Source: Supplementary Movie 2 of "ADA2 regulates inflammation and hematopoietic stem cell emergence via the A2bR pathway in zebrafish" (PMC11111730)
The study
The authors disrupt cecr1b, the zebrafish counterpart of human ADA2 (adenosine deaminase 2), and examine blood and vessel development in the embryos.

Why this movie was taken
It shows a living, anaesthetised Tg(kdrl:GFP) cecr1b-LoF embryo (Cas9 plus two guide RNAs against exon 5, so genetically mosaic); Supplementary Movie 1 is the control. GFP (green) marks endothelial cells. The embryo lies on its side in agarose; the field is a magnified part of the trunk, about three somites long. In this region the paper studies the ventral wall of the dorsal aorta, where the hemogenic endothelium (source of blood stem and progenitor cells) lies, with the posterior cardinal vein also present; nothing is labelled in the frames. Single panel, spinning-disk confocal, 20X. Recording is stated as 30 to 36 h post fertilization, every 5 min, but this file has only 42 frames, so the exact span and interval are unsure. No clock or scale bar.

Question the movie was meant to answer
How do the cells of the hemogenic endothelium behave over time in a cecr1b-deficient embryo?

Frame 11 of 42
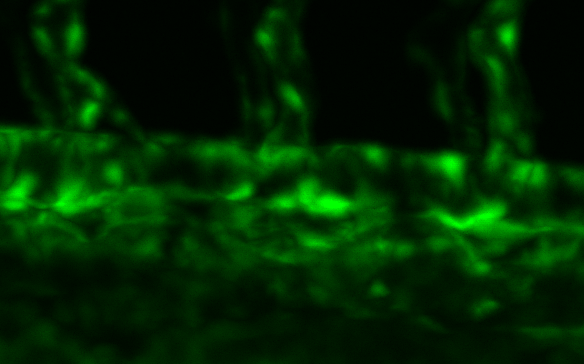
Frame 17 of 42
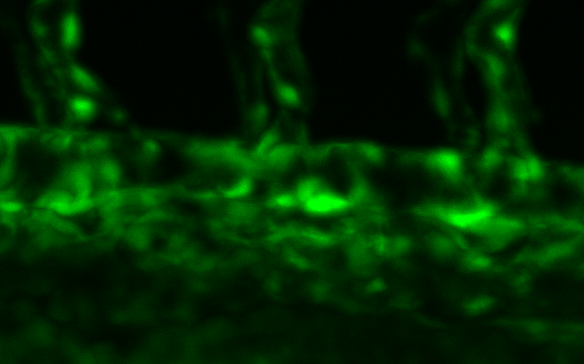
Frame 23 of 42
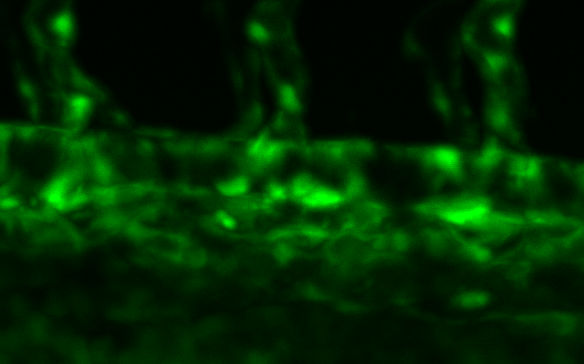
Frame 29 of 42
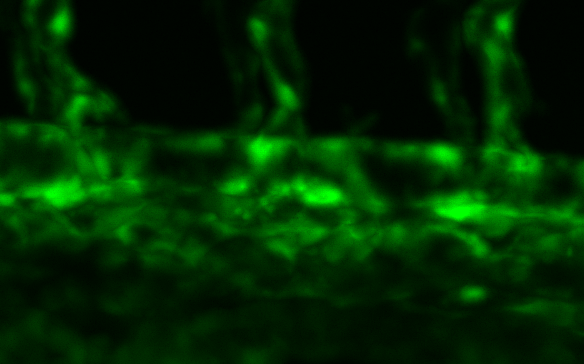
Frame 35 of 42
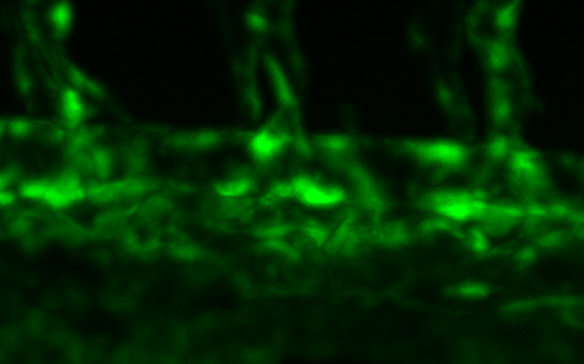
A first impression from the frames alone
A floor cell splits, one part leaves ventrally, and both parts break into granules. Seen: the end of the group compacts at 18-19, resolves into two parts by 20, and one part lies free under the floor at 22-24. It breaks into specks at 25, while the part on the wall becomes beaded from about 22-26. Established: normal emerging cells leave ventrally as intact cells, and runx1-deficient cells have been reported to burst on exit. Inference: death of both halves within a few frames fits a division whose daughters die, or a dying hemogenic cell torn in two, better than a shed cytoplast. Failure at the moment of exit would be a different defect from failure to specify hemogenic cells. It is one event in one mosaic embryo.

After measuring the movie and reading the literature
Emerging blood stem cell breaks into pieces
In one zebrafish embryo lacking the ADA2-like gene, one cell leaving the floor of the main artery broke into small pieces, an event that the authors themselves show and describe.

The tests needed to prove death of a hemogenic cell, namely nuclear, blood and death markers in three dimensions and counts in several embryos, cannot be run on this file. Two tests that could be run went against the fuller claim: the signal is not conserved at the apparent split, and a speck counter does not separate mutant from control.

What is seen is one event in one mosaic embryo. Blood stem cells normally arise when cells in the floor of the dorsal aorta round up and leave ventrally intact. Here a floor body brightens over frames 15-18, a second body appears ventral to it at 19, stretches with a thin link at 20-21, and lies free at 22-24. At frame 25 the 131 px body is replaced by pieces of 39, 39 and 12 px, which scatter and fade; the ventral signal falls from 28.9k at frame 24 to 5.2k at 33. The wall part becomes beaded and then granular. Brightness, drift and a neighbouring cell argue against an imaging artefact.

Death of one emerging cell is the likely reading, at about 80%, but inferred. The first reader preferred division followed by death of both daughters, or tearing. The combined signal of the two parts more than doubles over frames 18-21 while the adjacent bright group loses a fifth, so the wall part may belong to the neighbour. Division is common in normal emergence and remains possible at about 25%. The idea that cells fail at exit rather than at specification is not settled by this event: the authors' Supplementary Fig. 6 also shows fewer Runx1-positive cells at 30-34 hpf.

In the single control movie no released body was seen to burst, though small rounded bodies gather under its left floor late on. No second burst was seen in the mutant. One embryo each gives no rate and no test of cause.

The finding is already in the paper. Its text says that HSPCs are seen 'breaking into pieces as they bud' and cites this movie; Fig. 3a shows this event with arrowheads on both parts. The nearest independent paper opened, PMC6105311, describes bursting beneath the aortic floor in a Myl9b mutant and in embryos without flow. What remains is a small open question, whether both parts come from one cell and whether it divided first. The result scores low.

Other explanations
How the two parts arose (exclusive, sum about 1). (1) Whole body left, and a lobe of the adjacent bright cell filled the gap and then beaded, about 35%. For: ventral net signal about 27k against 29-35k for the body before the split; neighbour group falls 128k to 102k. Against: a link joins both parts at 20-21. (2) Division at exit, both daughters dying, about 25%. For: rounding, two bodies in one frame, thin link; mitosis occurs in normal EHT, 16% of sequences in the aortic plane and 31% below it. Against: no nuclei seen; signal is not halved but the sum more than doubles. (3) One dying cell torn in two, about 20%. For: stretched link breaks into specks. Against: same signal mismatch. (4) Shed cytoplasm, with the nucleated cell remaining or leaving the plane, about 15%. For: no nuclear label. Against: the wall part also becomes granular. (5) Other, about 5%, including imaging artefact (under 3%; neighbour and global measures stable). Phototoxicity as the cause of death is separate from these and is not excluded.

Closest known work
Nearest: PMC11111730 (source, opened): same event and same reading; does not discuss in passages read whether both parts come from one cell. Nearest independent: PMC6105311 (Lancino 2018, opened): cells expressing a Myl9b phosphorylation mutant burst beneath the aortic floor, and two released cells burst in 1 of 3 no-flow sequences; cites Kissa and Herbomel 2010 (runx1, during EHT) and Zhen 2013 (scl-alpha, after EHT), neither of which I opened. Same: emergence, then fragments. Differs: other perturbation; no paired-part death in passages read. PMC11136496 (opened): emerging cells divide and daughters complete exit; mentions possible abortive emergences. PMC10362509 (opened): mcm10 loss raises TUNEL death in the dorsal aorta at 32 hpf; no live bursting in passages read. PMC10150485, PMC13354807, PMC11537755 (opened): no bursting found in the searched passages. Left as new: only the beaded wall part and the untested question of division.

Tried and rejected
Equal-halves test of division by integrated signal: signal is not conserved, so the test came out against a simple split and cannot confirm division. Speck count against control: rises in both movies, so it does not discriminate; the contrast with control is by eye only. Second event in the mutant: faint specks at left floor, frames 20-25, and granular texture near (320,230), with no visible exit or burst; not counted. Control left bodies as debris: they persist for ten or more frames without scattering; left open.

